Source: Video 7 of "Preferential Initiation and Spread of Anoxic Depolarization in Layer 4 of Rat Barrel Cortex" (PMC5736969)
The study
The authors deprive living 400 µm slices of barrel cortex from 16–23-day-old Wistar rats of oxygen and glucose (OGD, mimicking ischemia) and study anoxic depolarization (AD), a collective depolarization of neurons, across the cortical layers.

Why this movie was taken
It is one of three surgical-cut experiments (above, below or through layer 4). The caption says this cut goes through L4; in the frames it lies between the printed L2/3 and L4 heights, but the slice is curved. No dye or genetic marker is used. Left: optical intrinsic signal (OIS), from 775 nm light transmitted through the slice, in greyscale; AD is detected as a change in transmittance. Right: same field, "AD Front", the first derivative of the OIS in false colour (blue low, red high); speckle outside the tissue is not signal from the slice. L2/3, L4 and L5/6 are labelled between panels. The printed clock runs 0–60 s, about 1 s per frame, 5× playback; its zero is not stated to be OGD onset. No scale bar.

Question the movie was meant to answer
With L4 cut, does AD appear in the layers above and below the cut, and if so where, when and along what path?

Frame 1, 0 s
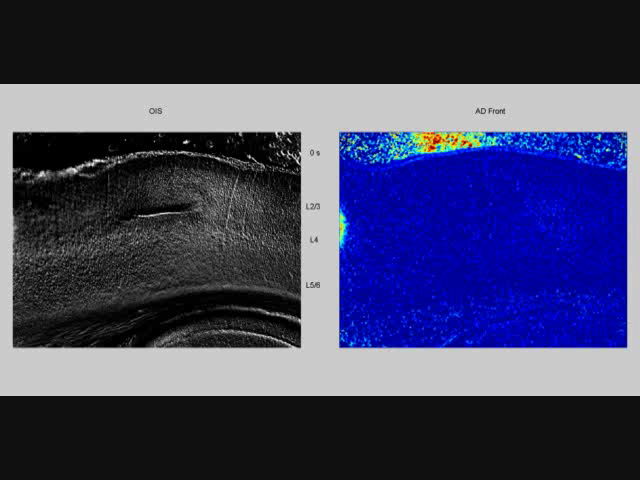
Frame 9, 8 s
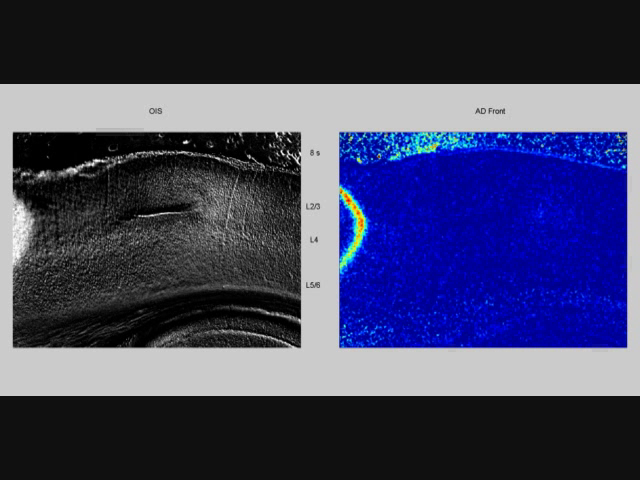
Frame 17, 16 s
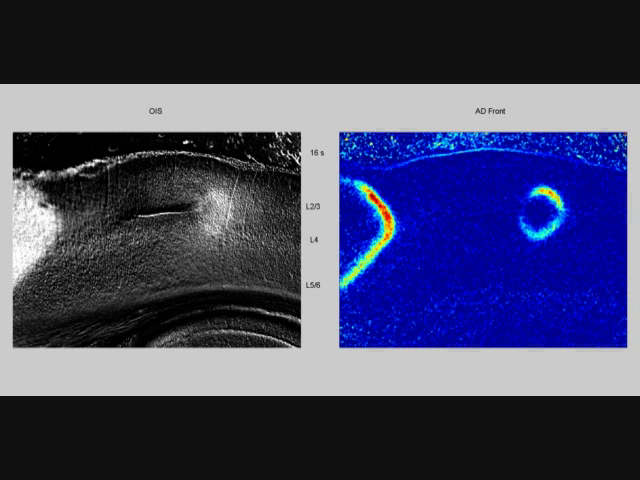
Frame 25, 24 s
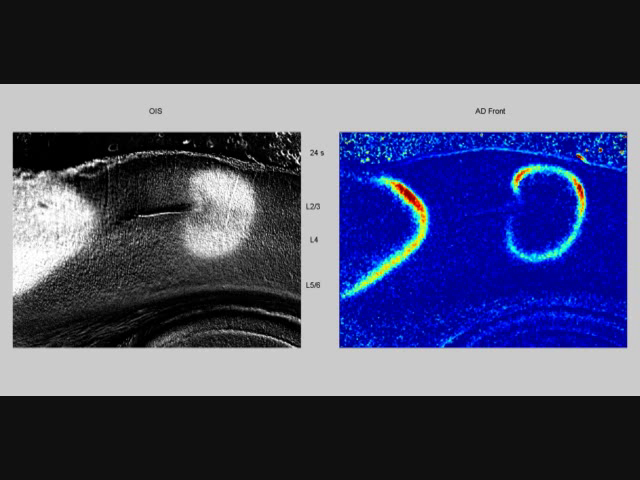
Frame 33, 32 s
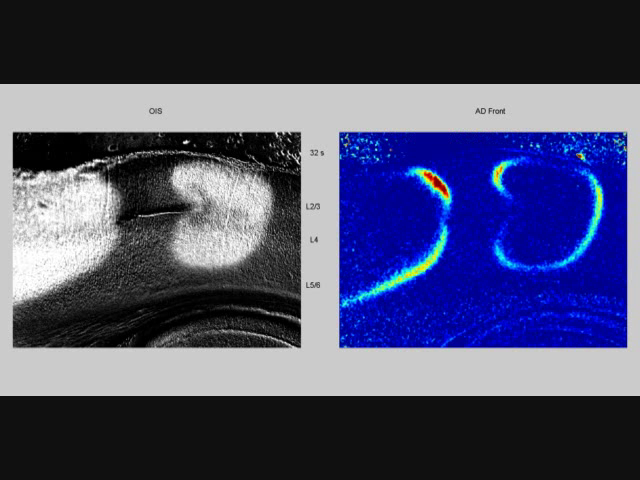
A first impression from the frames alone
The second ignition site brightens for many seconds before it fires, inside a broad pre-lit patch. Frames: a diffuse patch is already slightly bright and changing at frame 1. It keeps brightening, then sharpens at frames 10–11 into a spot and opens into a ring. The strips beside the slit stay steady. Inference: cells there may lose ion balance gradually, and AD starts when enough neighbours reach threshold together. The patch could then reveal an ignition site in advance. Uncut companion slices reportedly show a similar rise, so injury is not required. The unexplained part is how the patch size and rise rate set the ignition point and time.

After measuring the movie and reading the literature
Oxygen-starved cortex slowly brightens where depolarization later starts
At all three ignition sites whose lead-in was on film (three brain slices deprived of oxygen and sugar, one of them uncut), a patch of tissue in or near layer 4 slowly became more transparent for about 5 to 20 seconds before a wave of collective depolarization started there; why it does so was not measured.

No voltage, potassium or depth-resolved record exists for this movie, and slow slope failed as a unique marker of ignition: timed to its own AD, L4 tissue ahead of the left front brightens as fast (2.4 levels per frame) as the ignition patch (2.6). With those limits, the observation itself stands.

In this slice an AD front enters from the left and a second AD starts by itself just past the right end of the cut. Before any spot is visible there, the core brightens from 99 grey levels at frame 1 to 126 at frame 9, then faster, levelling near 155 by frame 13. Of 140 boxes of cortex, the ten steepest early slopes all lie at this site. Surround, white matter and the strips beside the slit stay almost flat. The broad bright area at frame 1 is partly fixed brightness: it extends into L2/3, where little changes.

The lead-in was seen at 3 of 3 sites filmed early enough: this one, uncut Video 2, and the left site of Video 5, where it lasted about 20 s. Video 1 and the first right site of Video 5 start too late to count; Videos 4 and 6 cannot test it. Two of the three sites lie near a cut end, so injury may help choose the site, but Video 2 shows that it is not required. At the Video 5 site another AD was already spreading on the right, so an influence from it is not excluded.

The growing area did not widen before ignition; at half-maximum it narrowed from about 35 to 20 pixels. This speaks against an AD already spreading at another depth, but weakly, because a sharpening peak alone would narrow it. Layer dependence is also unsettled: L2/3 hardly rises here (0.2), yet rises at 1.5 in Video 2.

The best explanation, inferred, is that cells of a roughly barrel-sized area lose ion balance slightly early and swell before regenerative AD begins among them. An LFP trace from another slice has a slow foot before its steep fall, but in high potassium light rises for minutes with little voltage change.

The text does not describe this rise in normal potassium; Fig 4C shows the patch around the small ring without comment, and a progressive rise is stated for high potassium. A slow, non-propagating optical rise before ignition is known for KCl-triggered spreading depression. What is left is a spontaneous, ischaemic case of a known kind. How patch size and rate set the time of ignition is untested.

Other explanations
1. AD already started at another depth of the 400 um slice and seen blurred (about 20%). For: transmitted light sums all depths; patch is diffuse. Against: at the paper's 1.7 mm/min it would spread about 230 um per side in 8 s, and the half-maximum area did not grow; Video 5 left rises about 20 s in place. The size test is weak (see details) and was made only in the main movie. Not excluded.
2. Ordinary foot of any AD rather than an ignition signal. Partly true and compatible with the best explanation: L4 and L5 by the left front and several Video 2 regions show it. Against it being universal: L2/3 left 0.20, L2/3 above the ring 0.17, L4 right of the ring 0.26.
3. Injury at the cut end as sole cause (about 10%). For: ignition next to the cut end here and near both ends in Video 5, so 2 of the 3 testable sites are near a cut. Against: uncut Video 2, one slice.
4. Influence of another front (about 5%). Main movie: flat tissue lies between. Video 5 left: an AD was already spreading on the right during its rise, so this is not excluded there.
5. Static optics or display (about 5%): explains part of the frame-1 bright area, not the rise.

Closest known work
Nearest: PMC10408042 (opened, passages). KCl-puff CSD in mouse cortical slices: the steep IOS rise follows, by several seconds, a slower, smaller, non-propagating IOS rise confined to the puff site (near zero at 200 um), eliminated by Ni2+ and nearly so by MK-801; cites a slow glutamate rise at the initiation site in vivo. Same: slow local optical lead-in, then ignition. Left as new: it happens without a local stimulus, under OGD, at a self-chosen site, at 3 of 3 testable sites.
PMC5736969 (source, opened): pre-AD dI/I rise in high K+, and the uncommented Fig 4C patch.
PMC8094470 (opened, passages): OGD foci by IOS, focal critical volume; no slow lead-in in the passages read.
PMC3430631 (opened, passages): hypoxic SD preceded by moderate reflectance decrease attributed to swelling; not mapped to ignition sites in the passages read.
PMC6305551 (opened, passages): same model, tissue swelling tied to aSD and developing after it; no ignition-site lead-in in the passages read.
PMC10034194 (opened, passages): none found.

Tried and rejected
Lamp drift (surround, white matter and cut strips flat); glow from the left front in the main movie (flat tissue between); cut as sole cause (uncut Video 2); Video 6 as a clean negative (slope -0.01, but tissue displayed near black); slope as a unique marker (failed); layer 4 specificity as general (failed in Video 2). Early steepest points scatter: up to about 20 px in the main movie, about 15 px in Video 2, and more in Video 5 before f19. Slope-versus-arrival correlation not run (confounded by distance). Six searches (27-29, 33-35) of titles and abstracts found no report of an optical lead-in at OGD ignition sites; that is a limited search.

